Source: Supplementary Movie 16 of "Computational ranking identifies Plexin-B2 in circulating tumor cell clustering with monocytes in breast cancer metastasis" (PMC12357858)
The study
The authors study how tumor cells associate with each other and with blood cells. They remove or reduce chosen surface proteins in breast cancer cells, place the cells in suspension culture and film them in an IncuCyte live-cell imager.

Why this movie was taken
It is one of four conditions combining control or PLXNB2-knockout cells with control or SEMA4C siRNA. This one is the human triple-negative breast cancer line MDA-MB-231, control (PLXNB2 not knocked out), treated with siRNA against SEMA4C, a membrane semaphorin. In this assay about 20,000 cells, dispersed to single cells, are plated per well in 96-well plates with a PolyHema coating. Cells appear green; the label is probably a Luc2-eGFP reporter marking tumor cells, but it is not stated for this movie. Single panel, 9 frames. Scale bar 300 µm; field 1.70 x 1.27 mm. No clock is printed and the frame interval is not given; assays were monitored for up to 24 h.

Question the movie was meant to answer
How does the arrangement of SEMA4C-knockdown cells in suspension change over time, if at all, and how soon?

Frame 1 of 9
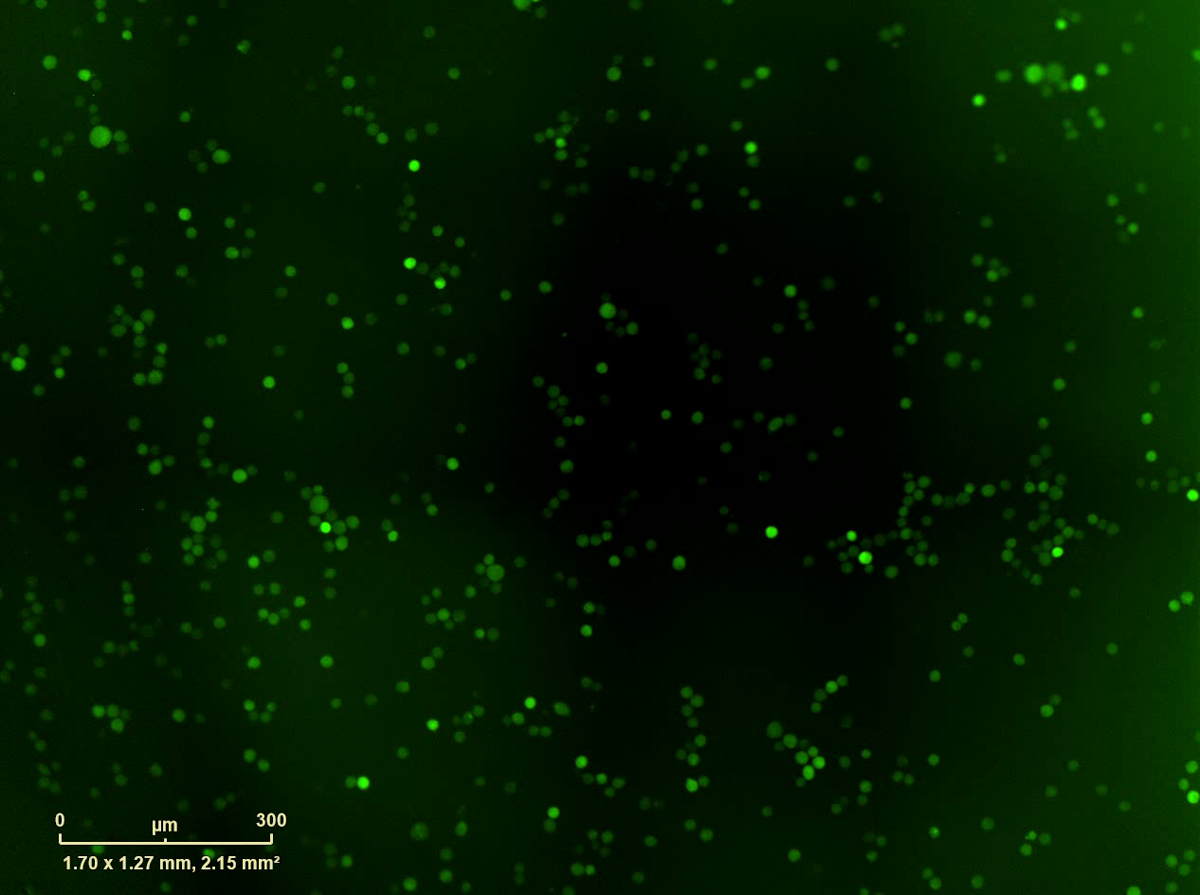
These MDA-MB-231 breast cancer cells have been deprived of a surface to grip, so any lasting grouping must come from cells holding one another. PolyHema blocks integrin-based attachment and spreading, leaving the cells round and able to drift, settle and collide. From other work, this mesenchymal line lacks classical cadherins (PMC2656544) and relies on other surface proteins to cluster, such as CD44 and ICAM1 (PMC8358026). SEMA4C on one cell can bind PLXNB2 on its neighbour, and plexin-B signalling acts on RhoA and Ras-family GTPases (PMC4138210) that control actin and adhesion. Here PLXNB2 is intact but siRNA should have lowered its ligand, so the experiment asks whether receptor-bearing cells can still cluster with less SEMA4C; residual protein or other partners could support some of it.

The population is still mostly dispersed: nearly half the roughly 580 cells in view are single spheres about 15 µm across, lying among pairs, short chains and loose groups of up to about ten. The exceptions lie right of centre, where some 30 cells already form an open, branching string and a looser patch of about 20 sits beside it. Even touching cells keep separate round outlines, so they have not compacted; many contacts may reflect settling or incomplete dispersal rather than adhesion. Brightness varies from cell to cell, probably through unequal reporter expression, and the few cells nearly twice the usual diameter may be polyploid.

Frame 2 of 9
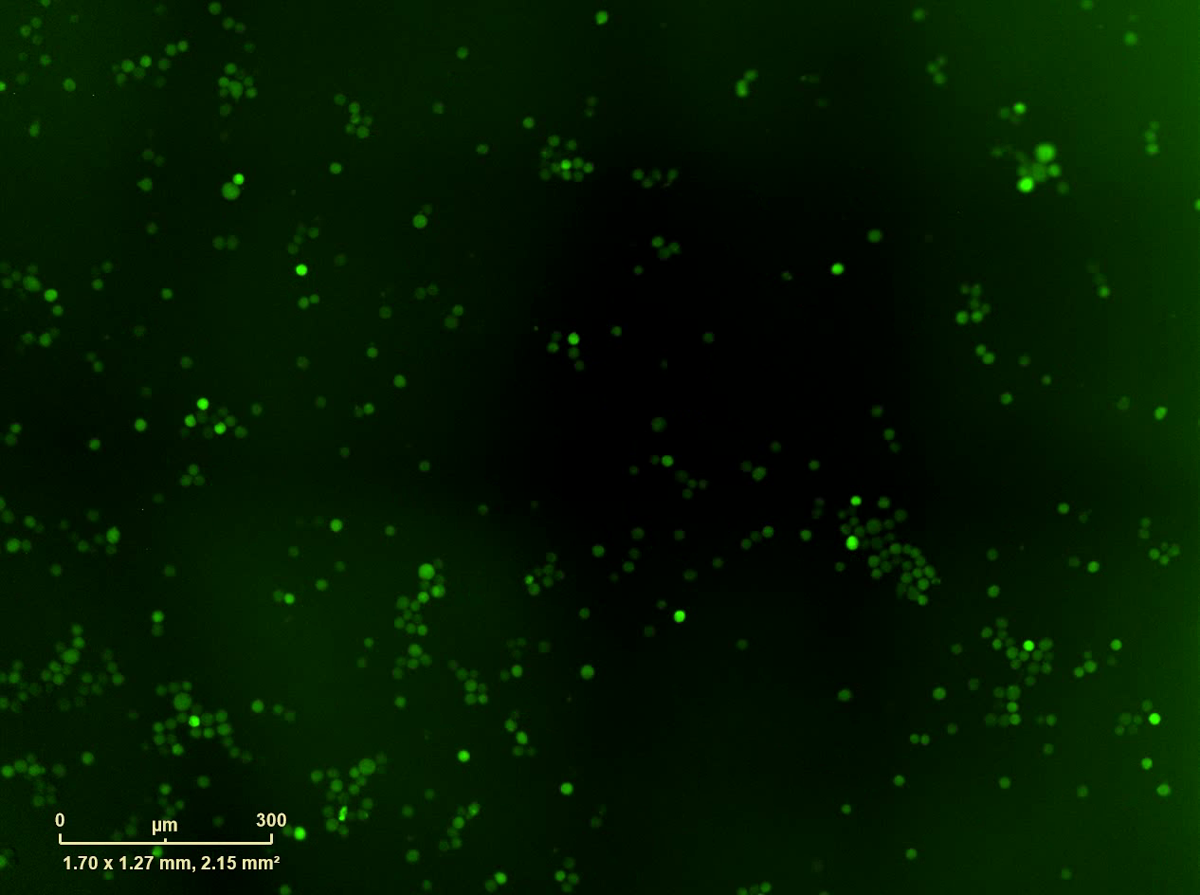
The SEMA4C-knockdown cells are already gathering: by this second frame, many singles and short chains have given way to loose, one-cell-thick islands of roughly 10 to 35 cells, with emptier space between them. The largest forms from cells that were already strung together. The open string right of centre has drawn in on itself, and its two bright cells, still in it, have moved from about 36 to 59 µm apart, so cells rearranged rather than simply being carried as a block.

Some contacts seem to hold under movement. A large cell and its very bright neighbour, apparently the pair seen before, would have travelled about 300 µm together while gaining cells around them, and a trio of large or bright cells near the upper right has shifted and turned but stayed together. This supports real adhesion in at least some of the contacts I earlier called uncertain.

Round cells without a grip are unlikely to crawl that far as a unit, so fluid flow probably carries them, and collisions followed by sticking add to the islands. Residual SEMA4C, other PLXNB2 partners or unrelated adhesion proteins could provide the hold. Cells still keep round, separate outlines, so contacts have not tightened into compaction. Because about a fifth fewer cells are in view, falling singles cannot all be counted as recruitment.

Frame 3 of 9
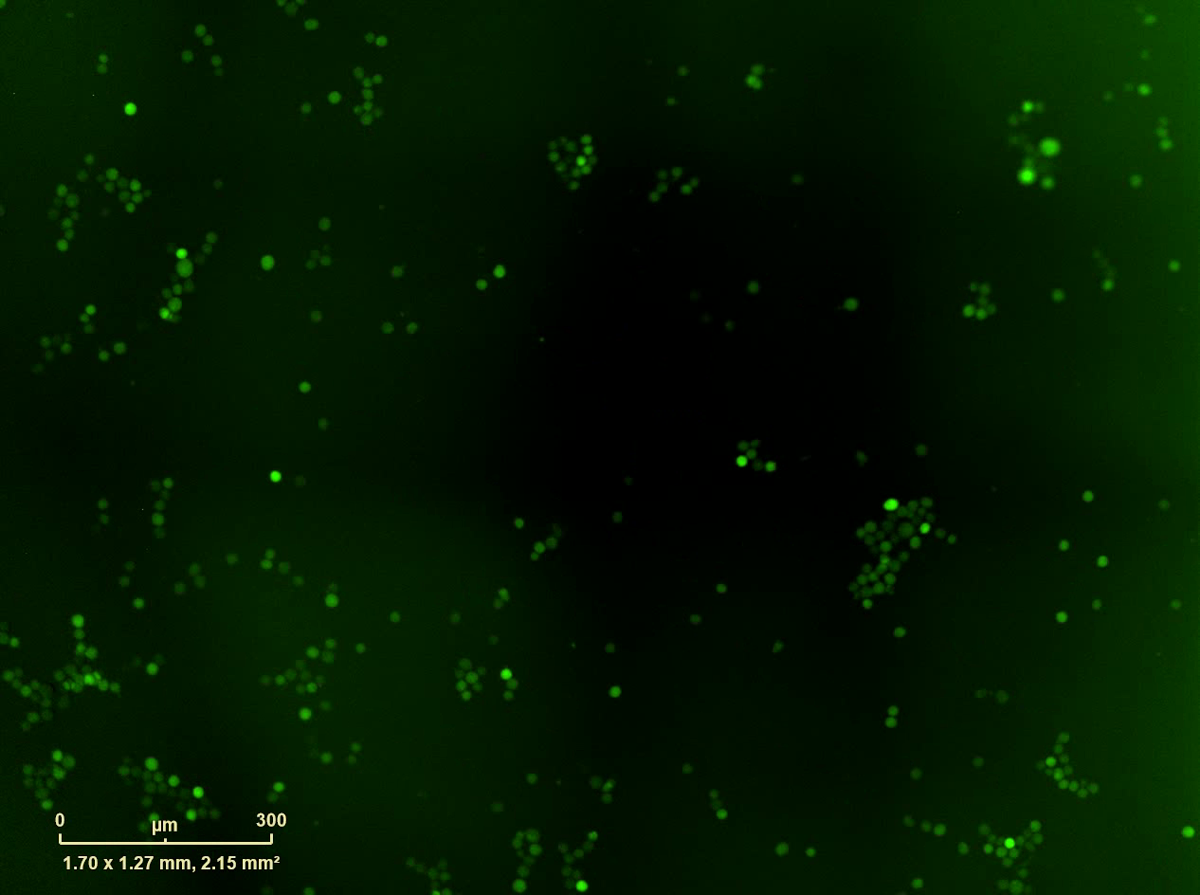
The SEMA4C-knockdown cells are now consolidating existing groups more than building much larger ones. The roughly 35–40-cell island right of centre has turned clockwise by a quarter turn or somewhat more while staying close to its place: its two bright cells and its tail swing round together, and the bright pair keeps the same spacing of about 58 µm. Such rotation nearly as a unit is hard to explain by cells merely settling side by side, so it strengthens the case for load-bearing contacts.

Some groups have closed up, most clearly the upper-central one, which has become a rounder cluster; the short row beside it stays open, so tightening is not general. Repeated collisions, with cells rolling into positions that give more neighbours, could do this; cortical actomyosin tension might help, but individual outlines remain round and there is no spheroid-like compaction. Toward the lower left, islands stay open and branched, suggesting cells stick before they can rearrange fully. Fewer singles remain in view, though drift prevents assigning all of them to clusters. Reduced SEMA4C, if the knockdown worked, has not abolished early cohesion.

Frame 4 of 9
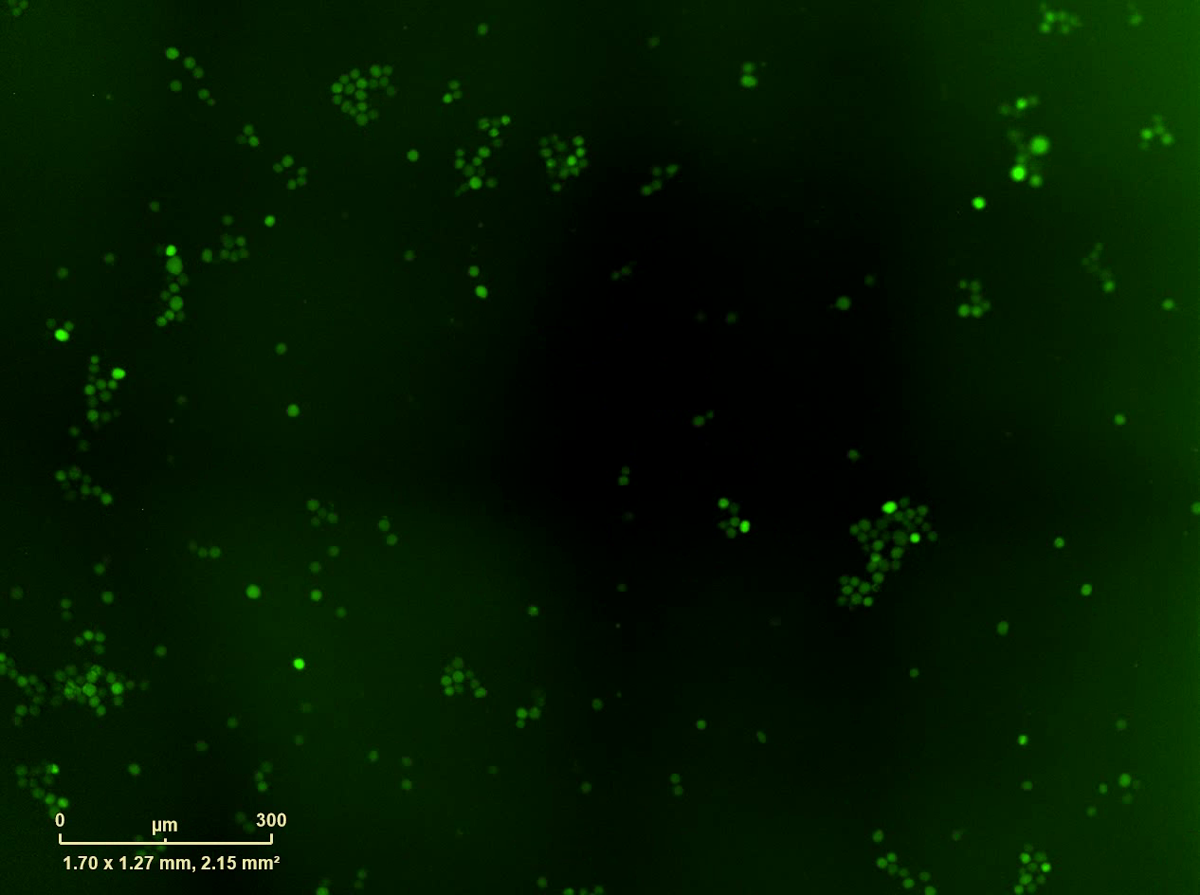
The SEMA4C-knockdown cells are still mostly tightening the groups they have, and the largest island gains no obvious new members. Right of centre, that island holds its place and keeps its two bright cells, while its tail gathers into a dense knot joined to the main body by a narrow neck. At lower left, an island that was open and branched has lost its upward arm and packed more closely, so those open shapes were not fixed. Cells probably roll around their neighbours until they gain more contacts; each still looks round, so compaction has not begun.

A handful of cells near the centre has moved roughly 90 µm and swung its brightest cell to the opposite side without scattering, which again supports real adhesion. Many singles remain, so capture is incomplete. A roughly 20-cell cluster now lies at upper left while several lower groups are gone; drift could explain both, so neither clearly shows growth or break-up.

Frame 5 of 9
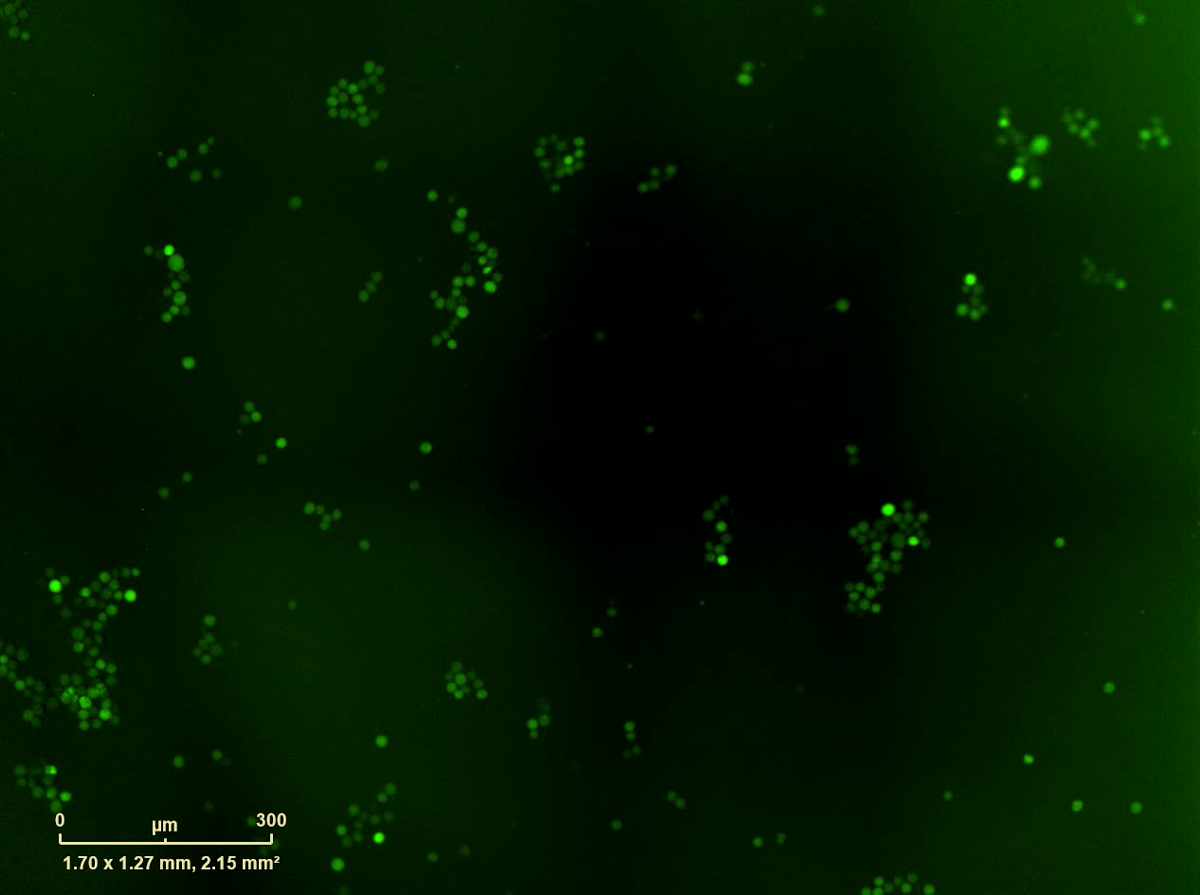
The SEMA4C-knockdown cells are growing their clusters again, now largely by whole groups joining. At lower left, the dense island has gained a long upper arm, making an open aggregate of about 60 cells, the largest so far. Groups that lay well above it have vanished, and their two bright cells appear to be in the new arm, which would mean a descent of about 315–355 µm, so these groups probably arrived already assembled. A second irregular chain of some 20 cells has formed in the upper centre, apparently from drifting groups. A small right-hand cluster seems to have captured a bright single from about 100 µm away, and three or four cells that lay above the upper-right group are now joined to it.

Neighbouring clusters, including the large right-of-centre island, barely moved, so transport is uneven, probably through local flow or differing drag on the well bottom. Tightening is not one-way: the central handful has opened into a longer row while adding cells. Merged groups keep ragged shapes and round cells, suggesting sticking outpaces rearrangement. PLXNB2-bearing cells can thus still build larger aggregates, though residual SEMA4C may contribute.

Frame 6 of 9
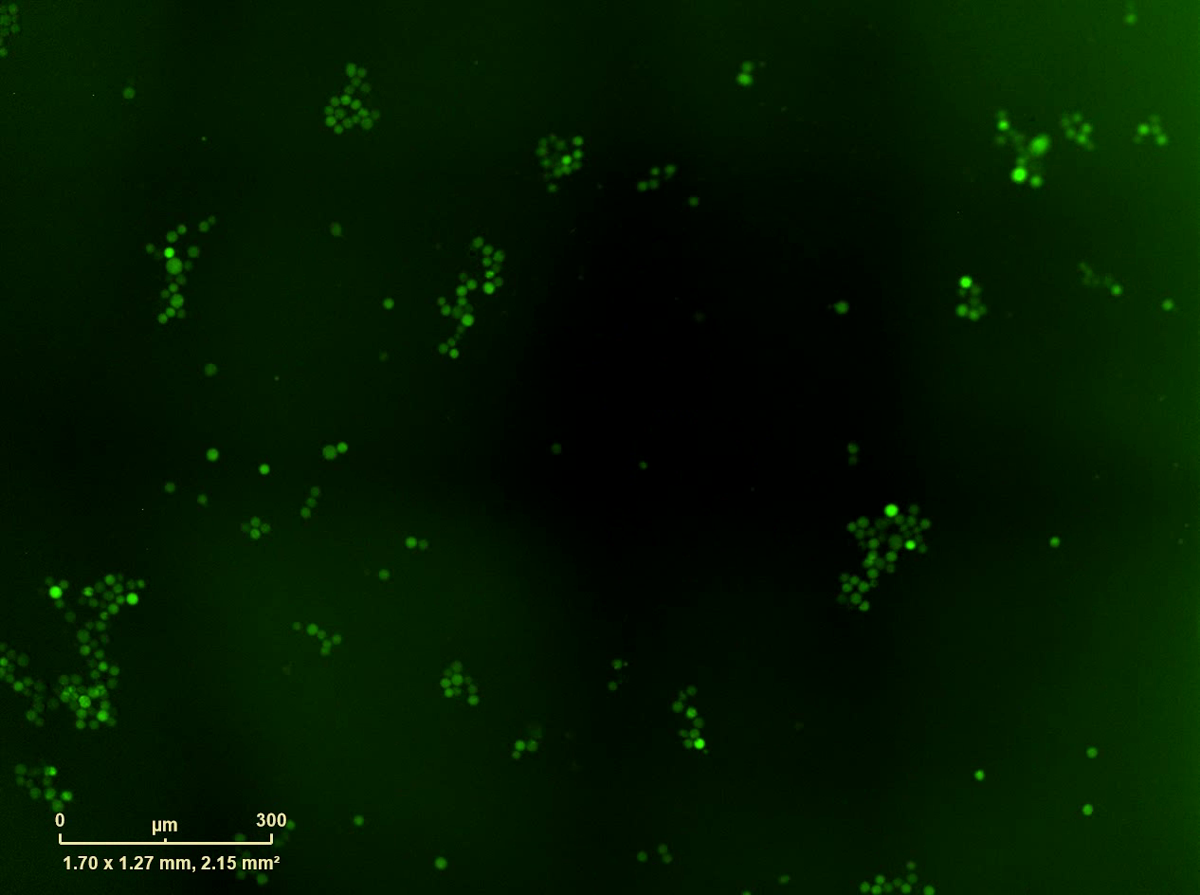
The SEMA4C-knockdown cells now show their cohesion most clearly in transit: small groups are carried down the well bottom without coming apart. The central row of about nine cells has moved roughly 260 µm with its order almost unchanged, its brightest cell still at the lower end. A five-cell group to its left appears to have travelled about 170 µm, kept its pattern and picked up one cell. Larger islands hardly moved, so flow probably carries loosely resting groups past more stationary ones while adhesive contacts resist the pull.

Capture continues modestly. The elongated left-hand cluster has gained about five cells at its upper end, probably the loose group that lay just above it. Not every contact lasts, however: the upper-central chain has lost about four cells, one of them enlarged, from its upper tip, some of which may have been only resting nearby. Clusters remain loose assemblies of round cells, with no compaction, so sticking is evident but shape-changing tissue tension is not.

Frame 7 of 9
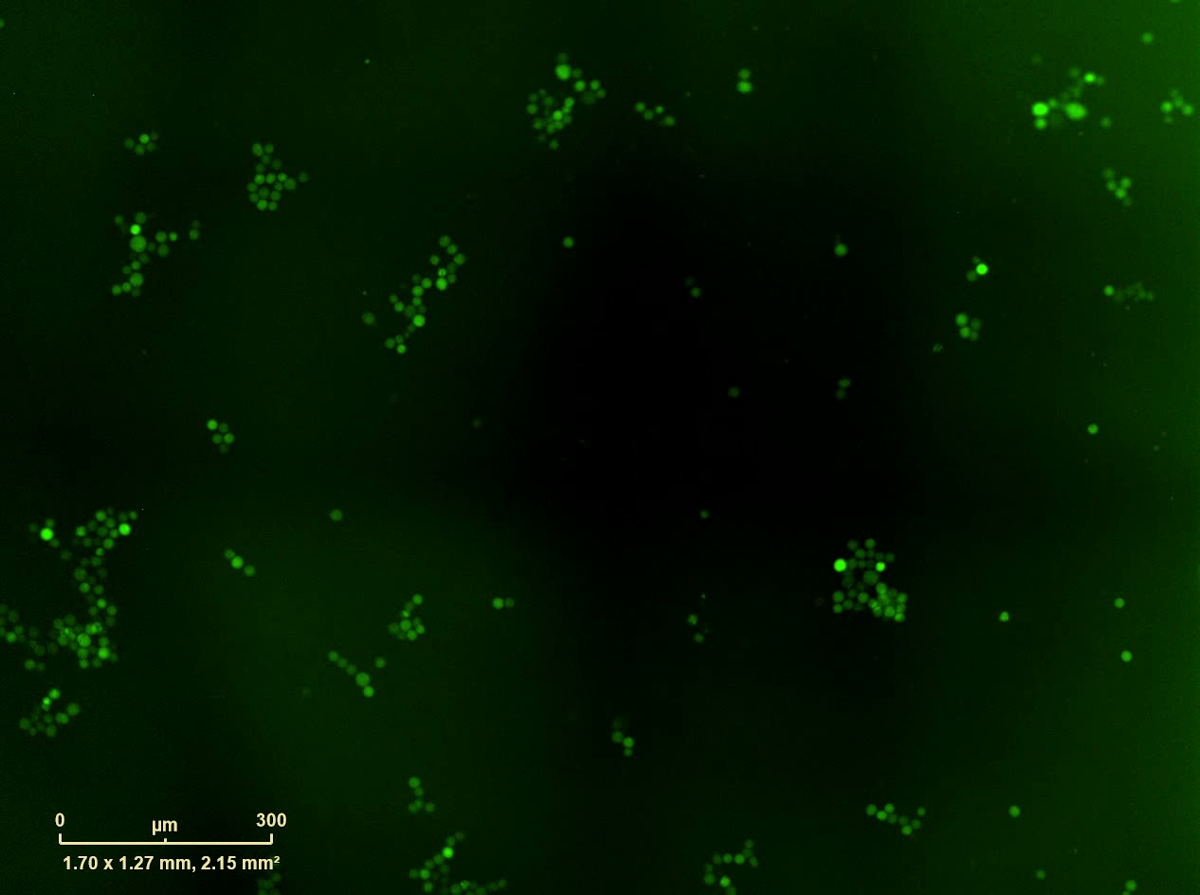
The SEMA4C-knockdown cells are still gaining neighbours and tightening one large island, but they also show that some contacts fail. The right-of-centre island has turned as a unit by roughly 60 degrees, counterclockwise this time and so opposite to its earlier turn, which points to outside forces rather than steady self-driven rotation. Its two bright cells keep their spacing, while its former tail has folded against the body, closing the narrow neck. Cells in the folded knot now overlap, so part of it is probably stacked in a second layer; outlines remain round, so this is repacking rather than true compaction.

The upper-central cluster has gained about seven cells, including a large bright one, probably as a small drifting group. By contrast, the small right-hand cluster has split: its bright cell, which I counted as captured in frame 5, now sits with two dim companions about 80 µm away, so that capture was not lasting. The big lower-left aggregate keeps its open arms nearly unchanged; its apparent 80–100 µm rise is mostly a shift of the whole imaged field and says nothing about the strength of those arms. If the plate was disturbed then, that could also have helped turn the island or pull the small cluster apart. Adhesion therefore persists but seems uneven in strength, and this condition alone cannot tie the weak contacts to reduced SEMA4C.

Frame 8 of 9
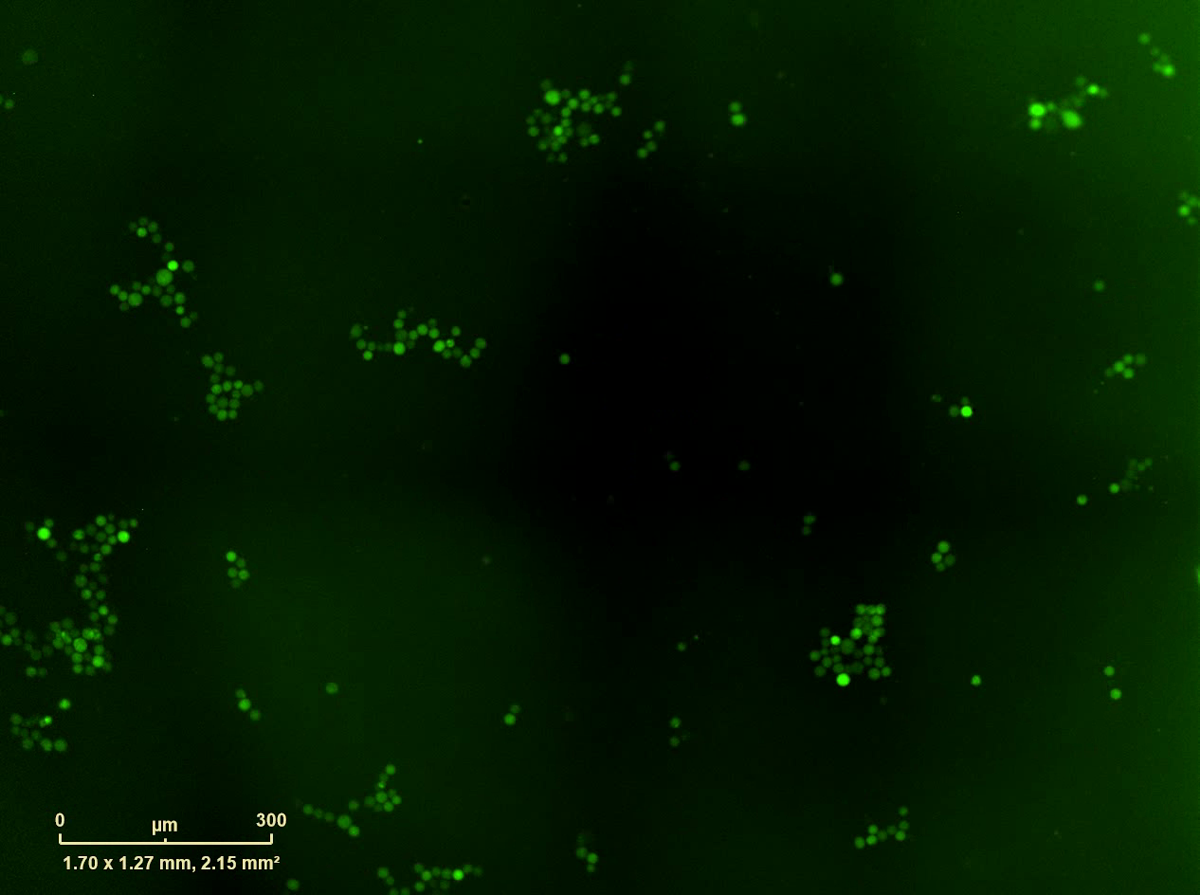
The SEMA4C-knockdown cells are still joining clusters together, and existing clusters withstand long transport. The elongated left-hand cluster has gained a small group at its upper end, almost certainly the five or so cells that lay above it. The upper-central cluster has grown again, from about 20 to nearly 30 cells, mostly along its upper arm. Farther down, a short chain and a compact handful have travelled roughly 210–240 µm and come together into one loose aggregate.

The longest moves are toward the bottom of the field, so flow probably brings groups together, and adhesion keeps them whole: a roughly 20-cell cluster covered about 300 µm with its outline preserved. The upper-central chain of about 20 cells has swung from steep to nearly level without breaking, so even a narrow string can be turned intact. The large right-of-centre island has turned a further 100 degrees or so in the same direction, its dense former tail still attached, while the big lower-left aggregate stayed almost still. The split small cluster has not rejoined; its bright cell and main group now lie about 200 µm apart. Cells remain round, so growth continues without compaction.

